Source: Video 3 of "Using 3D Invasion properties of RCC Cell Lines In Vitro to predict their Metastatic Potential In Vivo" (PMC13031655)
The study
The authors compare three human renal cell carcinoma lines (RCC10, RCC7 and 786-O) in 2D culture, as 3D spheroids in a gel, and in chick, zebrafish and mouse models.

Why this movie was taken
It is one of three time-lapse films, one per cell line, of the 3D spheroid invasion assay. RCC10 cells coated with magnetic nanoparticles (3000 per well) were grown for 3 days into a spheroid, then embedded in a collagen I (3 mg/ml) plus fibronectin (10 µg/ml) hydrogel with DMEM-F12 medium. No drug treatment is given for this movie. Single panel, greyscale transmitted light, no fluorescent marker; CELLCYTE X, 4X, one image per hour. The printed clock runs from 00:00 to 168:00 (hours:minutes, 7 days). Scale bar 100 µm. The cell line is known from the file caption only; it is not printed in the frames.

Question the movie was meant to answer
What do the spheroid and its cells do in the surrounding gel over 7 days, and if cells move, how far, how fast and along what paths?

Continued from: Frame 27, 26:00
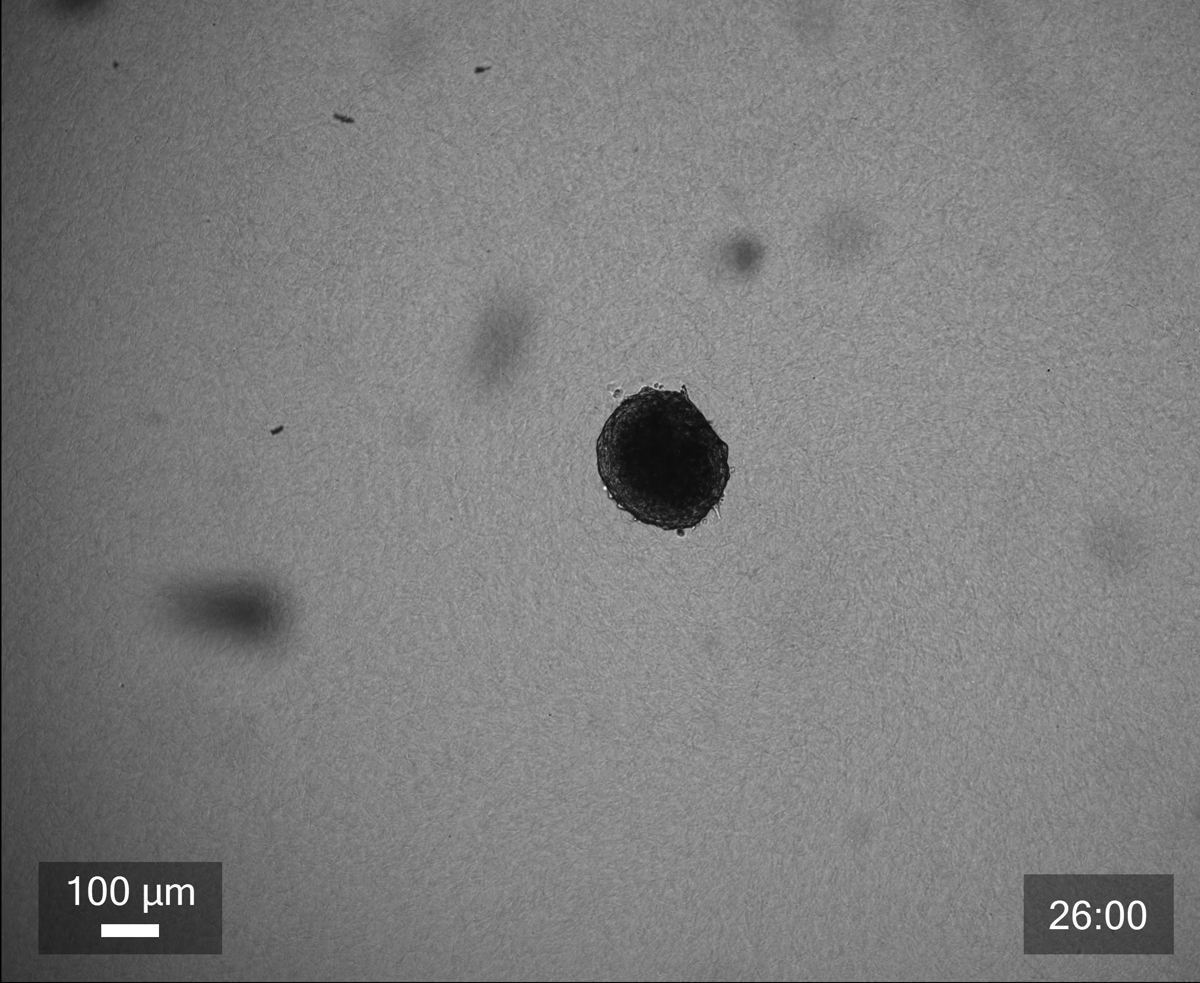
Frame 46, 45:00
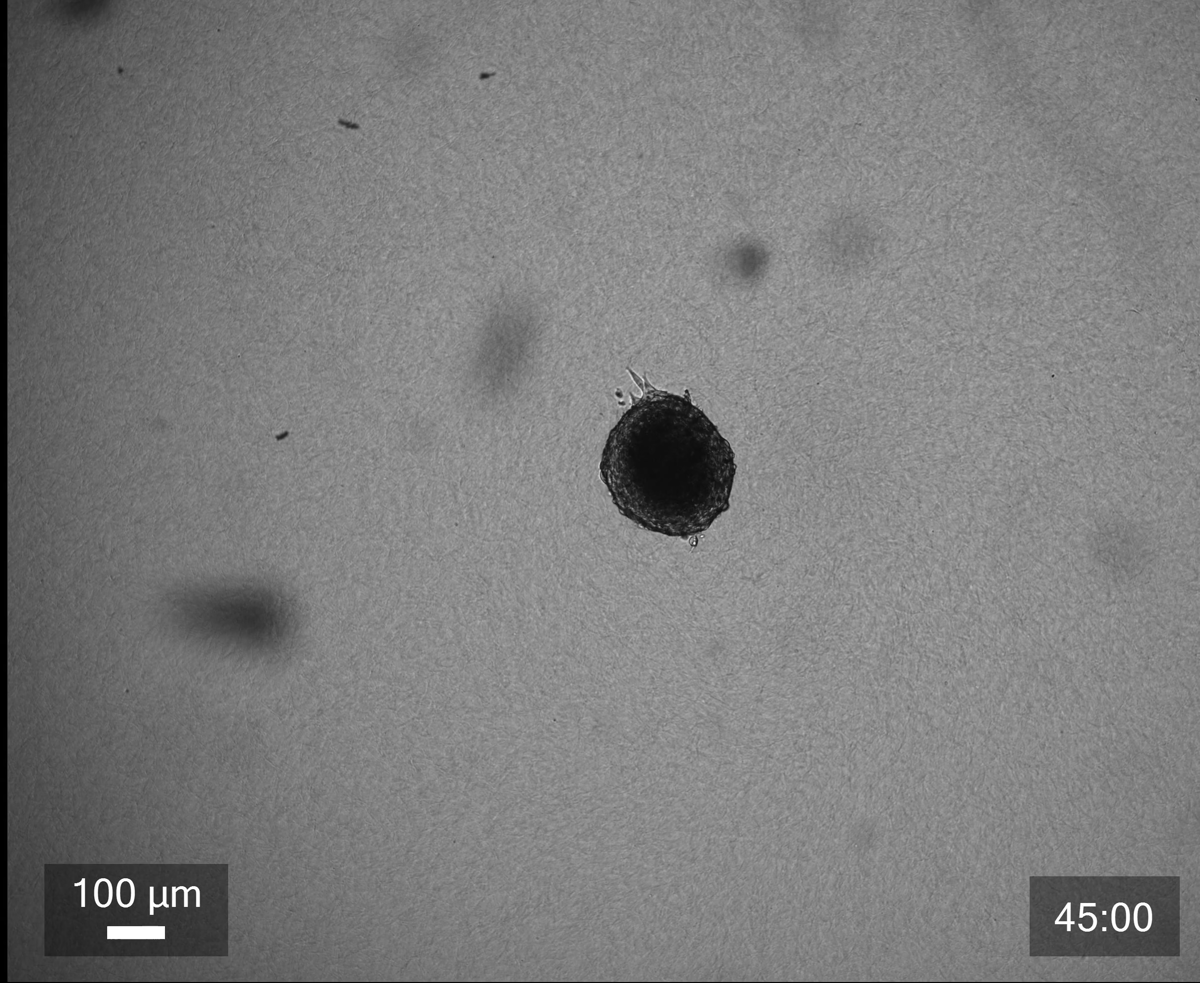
The RCC10 spheroid is now probing the matrix from at least two separate sites, and one long protrusion has already failed. At the upper pole, surface cells beside the old spike send out a tapered process from about 27:00; it reaches nearly 50 µm by 32:00, shortens by 36:00, then is replaced by a thicker, branching group about 50-55 µm long at 45:00. On the lower flank of the spike's side, the process first seen at 25:00-26:00 forks, reaches about 40 µm by 33:00, and shrinks back after about 39:00. Such changes in length and angle fit cells extending actin-driven protrusions and testing collagen and fibronectin through integrins.

Beside the lower knob, a thread-like process shoots out between 40:00 and 42:00 to some 70-80 µm, the deepest reach so far, and is gone by 43:00. A rounded, refractile body with a short tail sits at its base by 44:00-45:00, so a cell probably lost its grip, contracted and rounded up. The shed body at the upper margin has barely travelled and has been a pair since 30:00, through division, fragmentation or another cell being shed.

Most of the rim stays smooth, the spheroid still measures about 230 to 255 µm, and the nearby gel has moved inward by less than 1 µm, so most cells remain cohesive and traction is slight.

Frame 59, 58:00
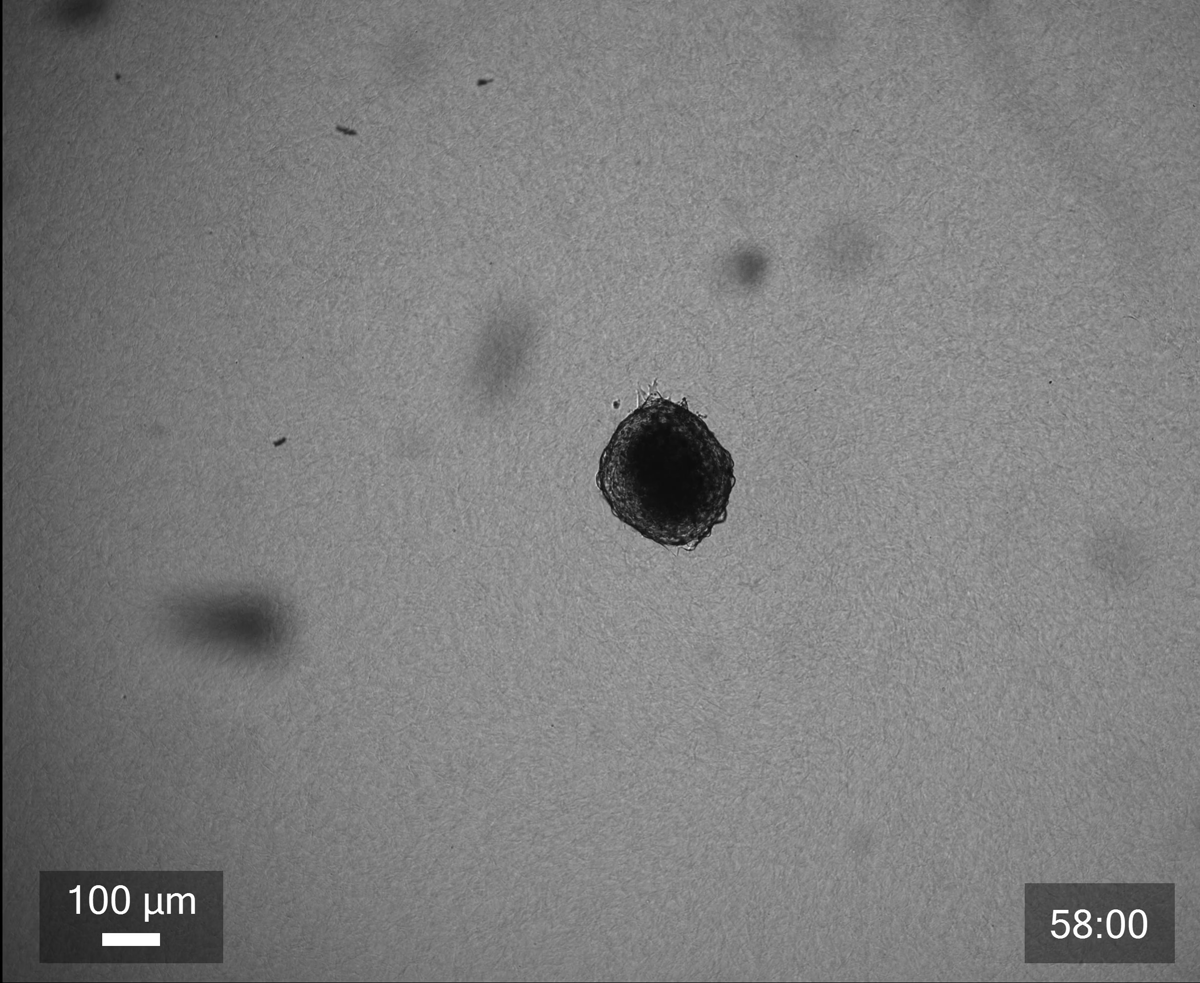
The RCC10 cells are still probing the matrix without committing to invasion: their longest protrusion persists for hours and then is withdrawn. From 47:00 to 56:00 one slender process dominates the upper patch, reaching roughly 50 to 60 µm into the gel. It shortens at 57:00 and by 58:00 only short processes of about 30 µm or less remain. Shortening over two hours fits failed adhesion followed by actomyosin retraction, although focus could hide a fine tip.

The remaining upper processes spread over a wider arc, and cells at the lower margin put out short tapered processes of their own from about 47:00, so surface cells are engaging the matrix at both poles. Rounded bulges along the spike-side flank are more probably blebs or loosened cells than leaders. Of the two rounded bodies nearby, one is still distinct and has not travelled.

The gel now gives a first sign of force: fibres nearest the spheroid have shifted about 1.5 µm towards it since 30:00, those far away only about 0.3 µm. An inward shift that fades with distance fits weak pulling by the surface cells. The spheroid remains about 230 by 255 µm, no strand or escaping cell is visible, and cohesion still prevails.

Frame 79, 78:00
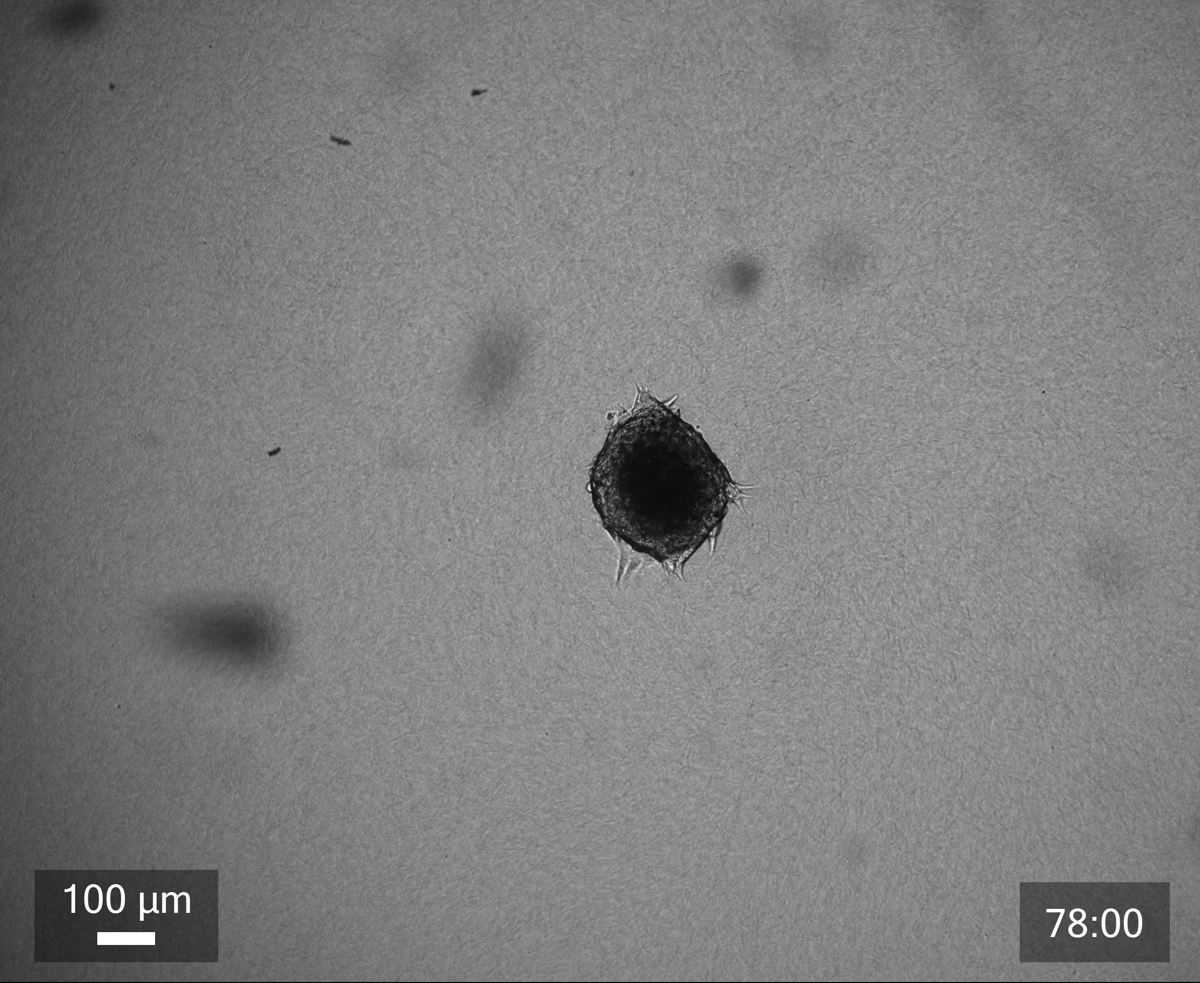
The RCC10 spheroid has switched from scattered probing to outgrowth around much of its rim, and it is now measurably pulling on the gel. At the upper pole, processes regrow by 61:00, reach roughly 60 µm around 65:00, then shorten by 68:00, supporting repeated extension and retraction. The lower pole keeps probing, with a spike about 40 µm long from 63:00 that later gives way to shorter ones. On the flank beside it, tapered cells lengthen between 71:00 and 78:00 at several micrometres per hour, reaching some 60 to 80 µm. The opposite flank, bare at 65:00, now bears a fan of about 40-50 µm.

These broader processes probably contain cell bodies, not just thin extensions, suggesting mesenchymal-style collective outgrowth. Gel fibres near the spheroid have moved about 3 µm inward since 30:00, and those at the edge of the field about 1 µm, converging on the spheroid from all sides. Tumour spheroids in other collagen gels produce such radial inward fields by contraction (PMC7192581), so integrin-based traction is the likeliest cause; proteolysis remains unseen.

All processes remain attached, and the rounded body at the upper margin stays put while the rim extends toward it. The mass is slightly elongated, about 240 by 270 µm, possibly through growth or spreading.

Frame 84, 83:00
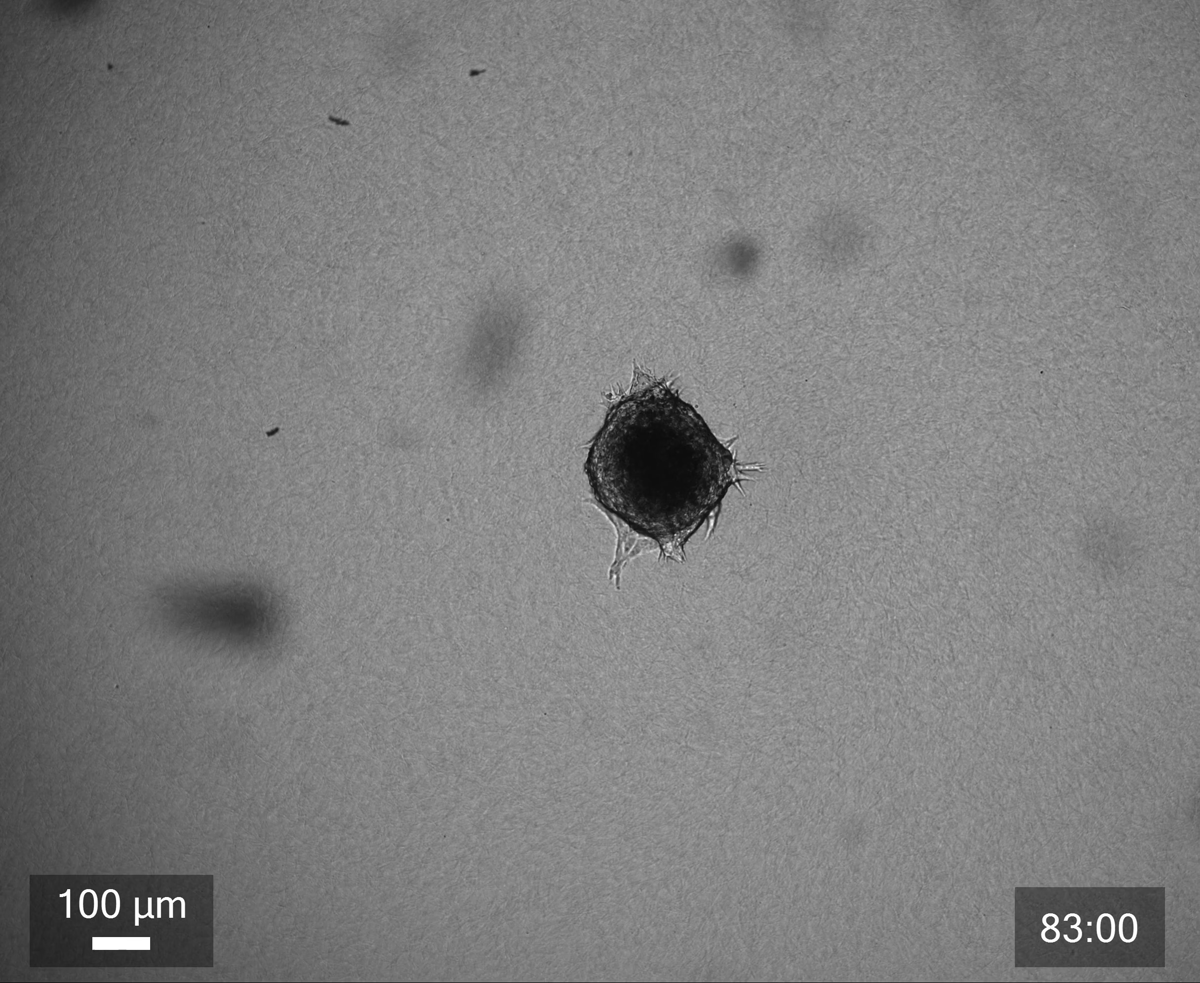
The RCC10 cells have turned one site of probing into a short multicellular strand, while the rest of the rim advances little. On the lower flank, relative to specks in the gel, the strand's tip moves about 40 µm farther in five hours, roughly 8 µm/h, and now lies some 100 to 110 µm from the rim. Separate tapered processes here become joined: by 82:00 to 83:00, roots from the flank and the lower pole converge on one beaded stalk. This suggests that neighbouring cells are following a leader along a shared path, perhaps through fibres it has pulled together or a track it has cleared by proteolysis, though neither is resolved and one branched cell could contribute.

The opposite fan lengthens only slightly, to about 50 µm, and the upper processes broaden without clear net advance, so their traction probably yields less sustained progress. The strand remains attached and no cell is free. The main body is about 250 by 275 µm, so outgrowth has not visibly depleted it.

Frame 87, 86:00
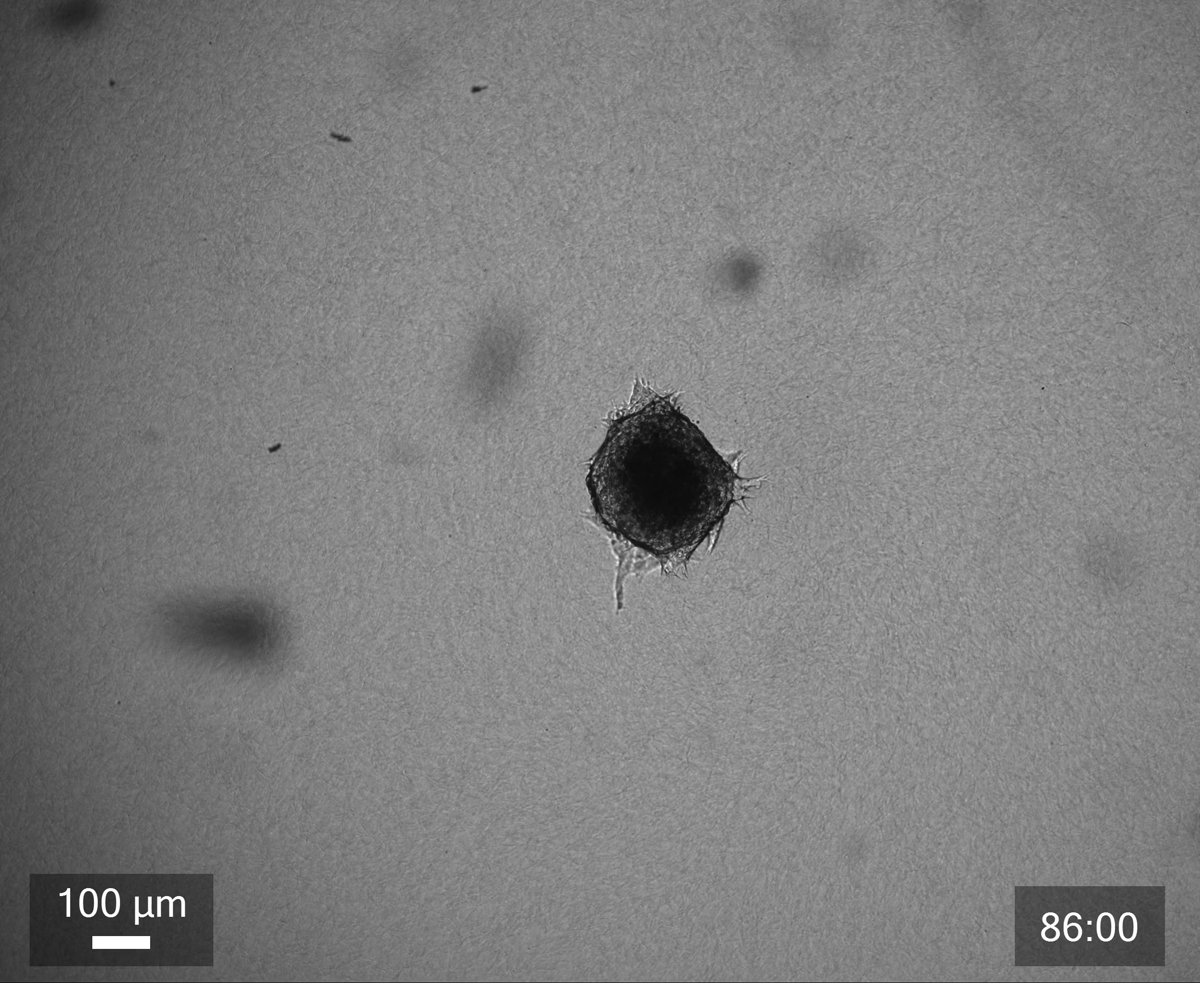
The RCC10 strand on the lower flank is still attached and has slowed while consolidating. Relative to specks in the gel, its tip gains only about 10 µm in three hours, roughly 3 µm/h, compared with the earlier 8 µm/h. Meanwhile the beaded, bulging stalk becomes slimmer and straighter, and the gap between its two roots looks more filled, like a small triangular web against the rim. This fits cell bodies moving or stretching along the stalk while neighbouring cells feed into its base, with the tip perhaps waiting to build new integrin adhesions or clear dense collagen. No cell boundary is resolved, so stretching of one branched cell under actomyosin tension would look similar.

The upper pole keeps its broad, webbed outgrowth, and the fan on the opposite flank shows no clear net advance. Their finer detail varies with focus. No cell has detached, and the main body shows no measurable change in size.

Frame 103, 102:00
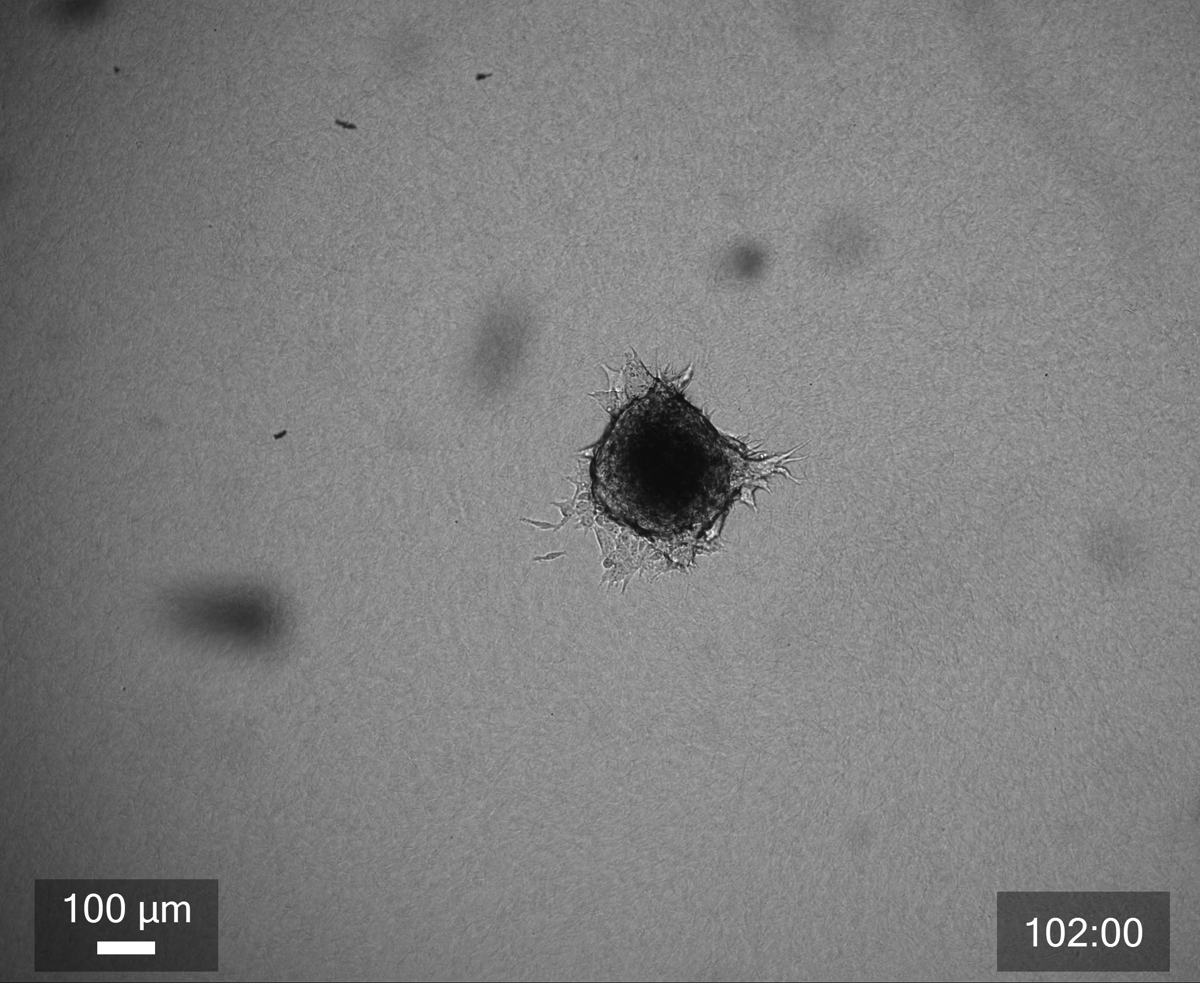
The RCC10 spheroid has moved from attached outgrowth to apparent release of its first single cell. Up to 99:00 the processes on the lower flank are still rooted; by 102:00 a spindle-shaped cell about 50 µm long lies separated in the gel, roughly 100 µm from the rim. A neighbouring elongated process reaches even farther, about 120 µm, but may still be connected. Both gain tens of micrometres in those three hours, faster than the earlier strand, fitting mesenchymal migration by adhesion and traction. A thin or out-of-focus tether cannot be excluded.

The former leading strand shortens after 91:00 and is absorbed into a broad, webbed group of cells by 94:00, so it was a transient extension rather than the lasting track I suggested. The opposite fan advances about 60 µm over the interval, its tip briefly bulbous, then branched; the upper fan widens. The main body stays about 245 by 270 µm, so cohesion is loosening only at the margin, with most cells retained.

